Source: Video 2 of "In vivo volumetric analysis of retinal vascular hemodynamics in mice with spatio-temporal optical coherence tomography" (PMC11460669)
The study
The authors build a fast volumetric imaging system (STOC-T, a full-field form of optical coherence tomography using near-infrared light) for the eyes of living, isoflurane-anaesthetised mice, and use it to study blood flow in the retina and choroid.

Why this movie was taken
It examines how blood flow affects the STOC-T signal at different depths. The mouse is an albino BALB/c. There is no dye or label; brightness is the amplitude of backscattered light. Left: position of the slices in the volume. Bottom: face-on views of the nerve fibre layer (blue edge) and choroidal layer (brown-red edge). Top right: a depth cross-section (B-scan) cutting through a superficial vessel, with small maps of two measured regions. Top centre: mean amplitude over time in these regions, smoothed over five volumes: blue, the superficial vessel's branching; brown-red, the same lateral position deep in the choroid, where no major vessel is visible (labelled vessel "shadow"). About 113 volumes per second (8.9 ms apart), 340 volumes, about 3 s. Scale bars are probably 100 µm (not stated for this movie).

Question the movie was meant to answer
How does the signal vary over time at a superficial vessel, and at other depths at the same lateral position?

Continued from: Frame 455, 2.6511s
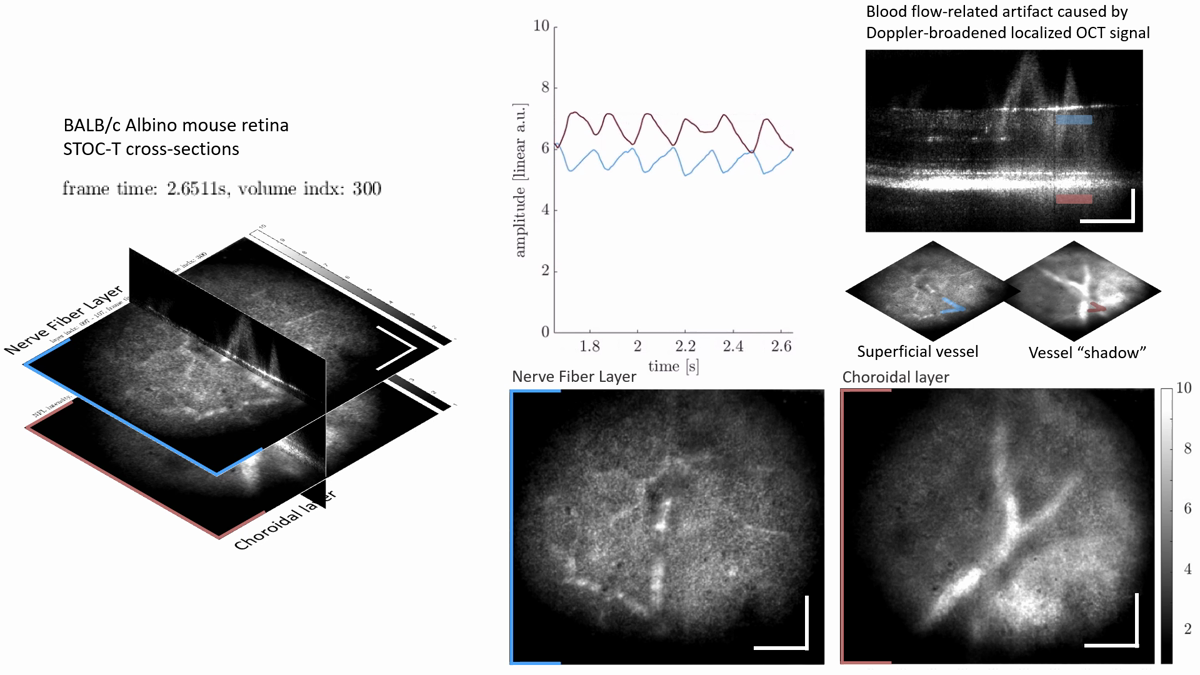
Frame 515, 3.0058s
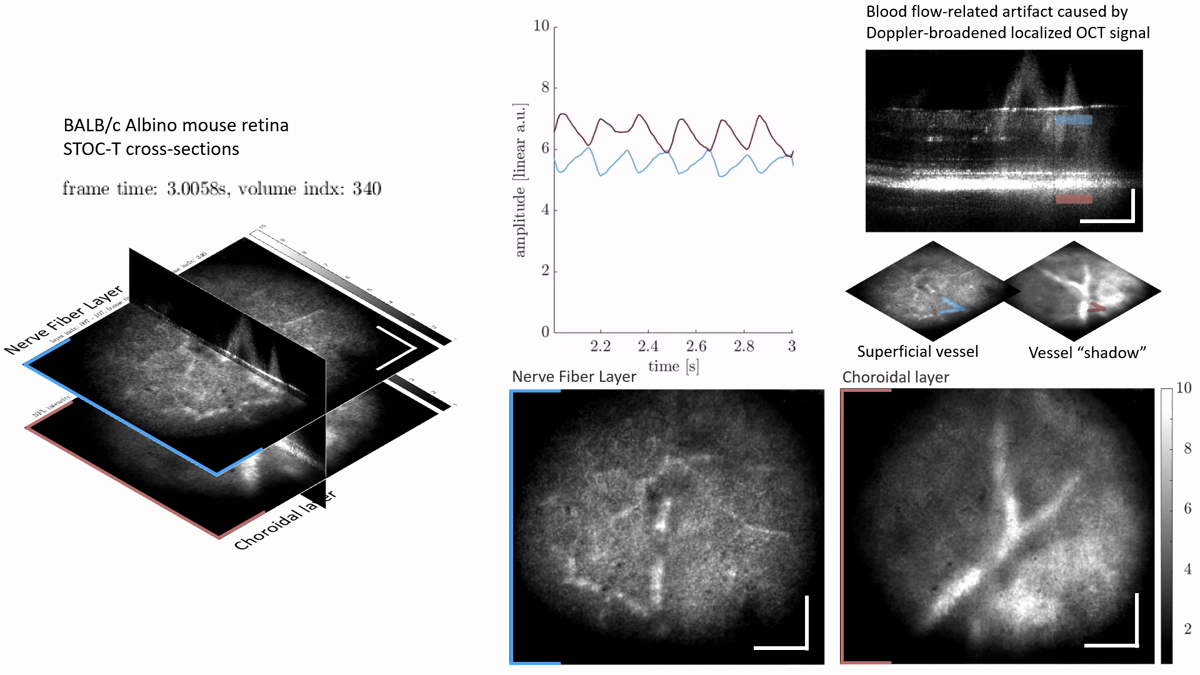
The heart has driven two more full surges through the superficial vessels, peaking in the choroidal trace near 2.71 and 2.87 s. That makes 18 beats, averaging about 6 per second. The last run-off is among the longest: the choroidal signal falls to about 5.75, its lowest, slightly below the superficial signal. This again fits red cells slowing further in a longer pause. Both traces may be turning as recording ends, perhaps at the next ejection, though smoothing is unreliable at the edge. A sixth tissue twitch, near 2.83 s, keeps the half-second, breathing-like rhythm.

In the latest beat, the streak and haze beside the choroidal trunk rose together and faded as nerve fibre layer vessels returned. Choroidal peaks held at 7.0 to 7.1, but the edge of the field beside the branching has kept dimming while the centre is unchanged, so the slow loss has not stopped and helps make this last choroidal low so deep.

Overall, retinal blood flow modulates signal at the two measured depths in opposite directions. Doppler-misplaced light from moving red cells best explains this, because most of the pulsing choroid copies the superficial vessels. The deep "pulse" there is therefore probably mostly retinal. The exception is one arm of the Y, which brightens with each surge under no fading vessel and may be a true choroidal pulse.

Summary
Retinal arteries and veins in the nerve fibre layer supply the inner retina, while the choroid feeds the photoreceptors from behind. The heart drove 18 flow pulses in 3 s, roughly 6 per second. In the first, red cells in the superficial vessels probably sped up until about 0.06 s, then slowed until about 0.16 s. Faster cells spread their backscattered light over a wider Doppler range, which this method reads as depth. The superficial vessels therefore faded, while plumes stretched into the vitreous and a streak and haze strengthened in the choroidal view beneath them. As flow slowed, the exchange reversed.

This repeated to the end, with beat gaps of about 0.15 to 0.18 s timed at the upstroke. The trunk's core stayed bright, partly because it sits at the top of the display range, but one arm of the Y pulsed by nearly a fifth. The whole tissue also twitched every 0.51 s, probably with breathing. Both traces drifted down, choroidal peaks from about 7.6 to 7.0 and superficial lows from about 5.5 to 5.2. The edge of the field beside the measured branching lost about a third of its nerve fibre layer brightness and a fifth of its choroidal brightness while the centre held steady, so the drift is a local loss of light there rather than a change in perfusion.

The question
At the superficial vessel, signal falls with each probable systolic surge and recovers in the run-off; at the same lateral position in the choroid, it does the opposite. The traces show this for 18 beats. The cross-section extends it to other depths: in the columns through the branching, inner retina dims by about 13% in systole, while outer retina brightens by about a third, choroid by rather more than a third, and vitreous signal doubles (display brightness). The strongly scattering band between outer retina and choroid dims by a few per cent. So light leaves the vessel's true depth and reappears both above and below, although only two depths have calibrated traces.

Away from the Y's free arm, almost all of the strongly pulsing choroid lies beneath superficial vessels that fade at the same moment. This favours Doppler-misplaced light, as the movie's own title states, over simple shadowing. A smaller true choroidal pulse in the measured region cannot be excluded.

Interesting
First, beat timing and tissue movement share a nearly half-second rhythm. Twitches near 0.28, 0.77, 1.28, 1.80, 2.31 and 2.83 s correspond to about 117 per minute, within the breathing range reported for isoflurane-anaesthetised wild-type mice (PMC11004241). They slip later relative to the heartbeat, so the heart alone does not drive them. Longer gaps are followed by deeper choroidal lows and shorter plumes, as expected if red cells slow for longer (timing moderately sure, breathing as cause likely but unrecorded). Simultaneous ECG and respiration recording would test this.

Second, one arm of the choroidal Y brightens with each surge although no superficial vessel above it fades. This is the best candidate for a genuine choroidal pulse (moderate to low confidence, because light from a vessel at another depth could also land there). Correcting the Doppler spread, or measuring this arm at several depths, would help separate the two.

Third, two superficial vessels make plumes of different width and height. They may differ in calibre, tilt or speed, or be artery and vein (identity unknown). Tracing them to the optic disc and measuring pulse timing in each, without smoothing, could identify them.

